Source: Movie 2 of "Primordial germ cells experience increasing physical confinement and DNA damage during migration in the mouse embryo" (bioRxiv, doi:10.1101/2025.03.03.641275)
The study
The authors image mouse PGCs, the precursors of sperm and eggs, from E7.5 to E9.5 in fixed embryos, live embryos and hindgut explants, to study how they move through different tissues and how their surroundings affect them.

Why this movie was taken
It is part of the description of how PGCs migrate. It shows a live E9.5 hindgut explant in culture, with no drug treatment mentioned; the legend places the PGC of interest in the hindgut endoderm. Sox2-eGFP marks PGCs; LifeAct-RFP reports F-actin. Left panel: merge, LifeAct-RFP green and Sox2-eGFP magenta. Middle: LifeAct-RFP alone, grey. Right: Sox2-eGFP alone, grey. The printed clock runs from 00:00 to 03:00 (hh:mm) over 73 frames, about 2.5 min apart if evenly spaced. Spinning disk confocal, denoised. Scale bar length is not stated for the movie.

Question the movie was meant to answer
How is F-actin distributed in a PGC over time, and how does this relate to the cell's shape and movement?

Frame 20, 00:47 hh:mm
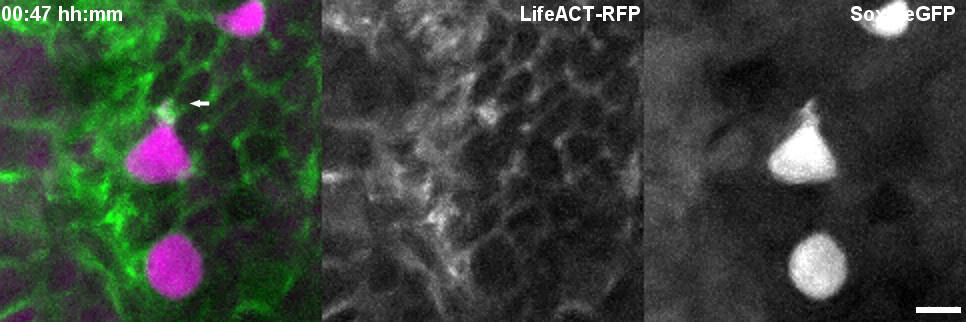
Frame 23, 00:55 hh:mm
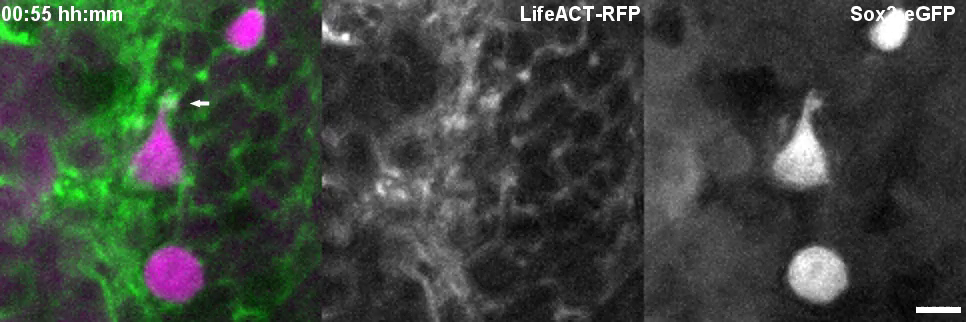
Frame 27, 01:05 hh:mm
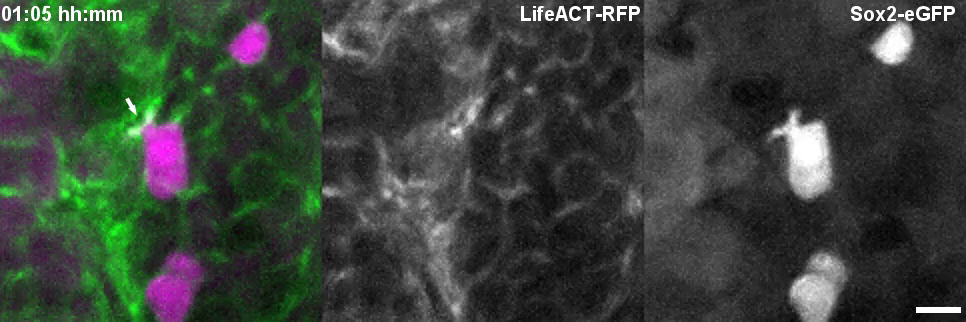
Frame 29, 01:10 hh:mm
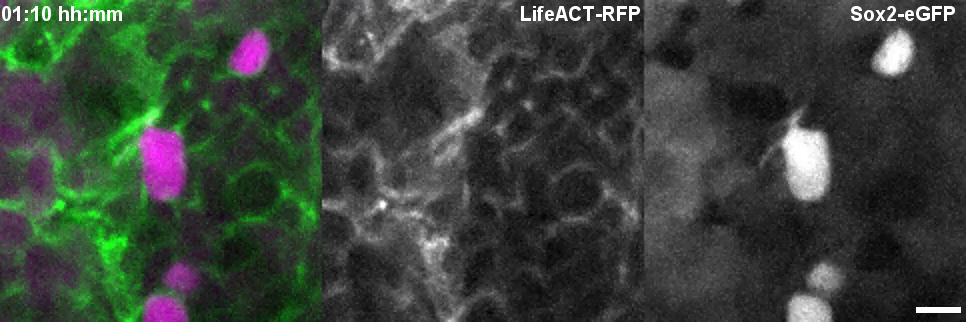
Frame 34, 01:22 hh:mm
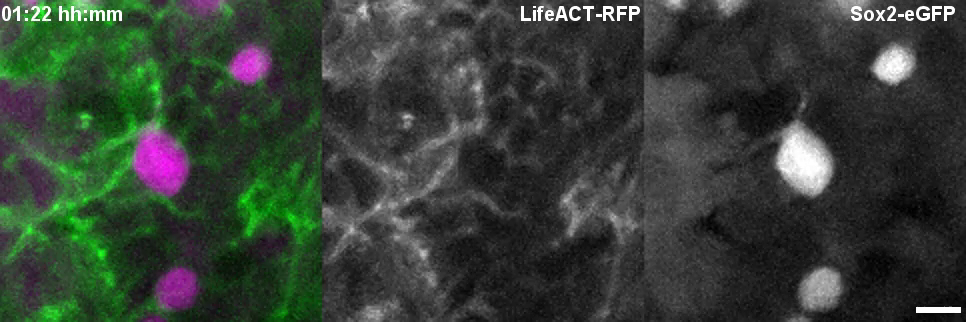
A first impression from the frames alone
Protrusion site appears to sweep round one side of the cell in a consistent rotational order. Frames: from 00:45 the leading process arises at the crest (00:45-00:55), then on the adjacent side branch (01:00-01:10), shoulder (01:22-01:25), lower flank (01:32-02:00), and finally the underside (02:05-02:32). After the earlier jump from one end to the crest, successive fronts mostly step the same way round, covering about half the outline over about 100 min. Processes overlap in time, and the crest process recurs until 01:42, so the order is a tendency. Few clear processes face the regular honeycomb of cells on the opposite side. Inference: each new front may be biased to start beside the last one, through a travelling cortical excitability wave, body rotation, or a local cue along the band. Random switching on a restricted arc could also give this order, since there are few events and only one cell.

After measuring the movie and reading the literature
Germ cell's probes shift round one side
In 1 mouse germ cell filmed for three hours, five successive extensions appeared at the top, upper left, left, lower left and bottom in turn, but this ordered stretch was not seen in the 4 other cells measured and chance or tissue sliding past the cell may explain much of it.

The tests that would establish a directional rule cannot be run here: onset angles in 3D in many PGCs, an ECM marker for the border and an internal marker for body rotation. The tests that could be run give a weak answer.

What is seen, in 1 cell: GFP-filled processes become prominent in turn at the crest, side branch, left shoulder, lower left and underside from 00:45 to 02:32. The dominant site turns a net 188 degrees counterclockwise. Right-side signal is weak, median 22 grey levels against 118 on the left arc. The restricted arc is therefore clear in this plane; the rule for order is not.

Against a sweep, the dominant site also makes 3 clockwise steps against 5 counterclockwise ones, an upward arm drifts back, and before 00:45 the order is clockwise. Five ordered fronts give p = 0.017 only in a window chosen after viewing; from frame 4, p = 0.14. Allowing any window, runs of five or more appear in 4-7% of shuffles of seven to nine events, and in 9% with the upward arm counted. Lower values come from splitting one process into two events or counting a 2-degree difference as a step.

Surrounding tissue slides down past the nearly fixed cell during frames 19-34. Beside the side branch, both colour channels give 19 px in frames 25-29, against about 41 px for the tip by eye. About half of that movement could be passive. Left tissue then reverses upward while new fronts form lower, so drift cannot explain all of it. Detached patches and flickering neighbours show processes crossing the optical plane, although the followed cell's area stays steady.

The order does not repeat in 4 of 4 other measured PGCs: one in this movie and one each in Movies 1, 4 and 5. Movie 7 was only viewed. Most of these cells are already polarised, so they are imperfect controls.

The best account is repeated probing on the side facing the fibrous actin band, with order from few events and some tissue sliding. That the band is the endoderm border, and that the cell explores it, is inferred. The source already reports several simultaneous dynamic protrusions and suggests exploration before exit; Figs 1k-l and 3e-f plot actin and length, not angle. Dictyostelium pseudopods start near earlier ones but alternate left and right. What remains new is one half-turn sequence in one mouse PGC: a lead for 3D tracking, not a finding.

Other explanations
Next front biased to start beside the last (splitting or excitable cortex), 0.13. For: the side branch forks by the crest process; the underside process begins beside the 204 one. Against: 140 to 204 jump with a detached patch, 3 clockwise steps, no repeat. The needed tests, 3D onset tracking in many cells and a cortical signal free of neighbours, cannot be run: LifeAct in the rim is mostly somatic.
Moving cue or gap at the interface, 0.1: no ECM marker, untestable.
Optical-plane drift showing different processes in turn, 0.09. For: lower PGC brightness 177, 127, 156, 124 at f24, f41, f50, f52 and detached GFP patches f36-43, f51-56, f65-68. Against: followed cell area steady, about 2,650-3,300 px in f19-57, and processes lengthen and thicken.
Passive carriage alone, 0.06. Against: upward flow after f39; underside tip about 52 px right and 32 down in f51-62 (automatic tip, can jump) versus tissue 17 right and 2 up.
Whole-body rotation, 0.02. Against: the upward arm stays while others change; no internal marker.

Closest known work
Nearest for the cells: PMC12998503 (published version of the source; passages read): multiple simultaneous dynamic PGC protrusions, possible exploration; no angular order.
Nearest for the rule: PMC7877599 (passages read) and PMC7465517 (passages read): in Dictyostelium new pseudopods start near earlier ones, with position memory and left-right alternation. Same: new sites depend on old. Differs: zig-zag not one-way, within seconds to minutes, amoeba.
Not opened, abstracts only: PMC6799977 (travelling signalling waves), PMC10110502 (zebrafish PGC protrusions), PMC5010735 (run and tumble), PMC10605924 (protrusions across basement membrane).
Left as new: only the half-turn one-way order in 1 mouse PGC, which is not statistically secure.

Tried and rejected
Passive drift as the only cause: rejected, flow reverses on the left. Whole-body rotation: unlikely, an upward arm stays. Loss of focus of the followed cell body: not supported, area steady, though thin processes do leave the plane. Travelling LifeAct wave: not measurable against somatic actin. Automatic tip tracking jumped between arms, so the side-branch tip was read by eye. The a check run test treating 228 and 230 deg as ordered was discarded in favour of a check.

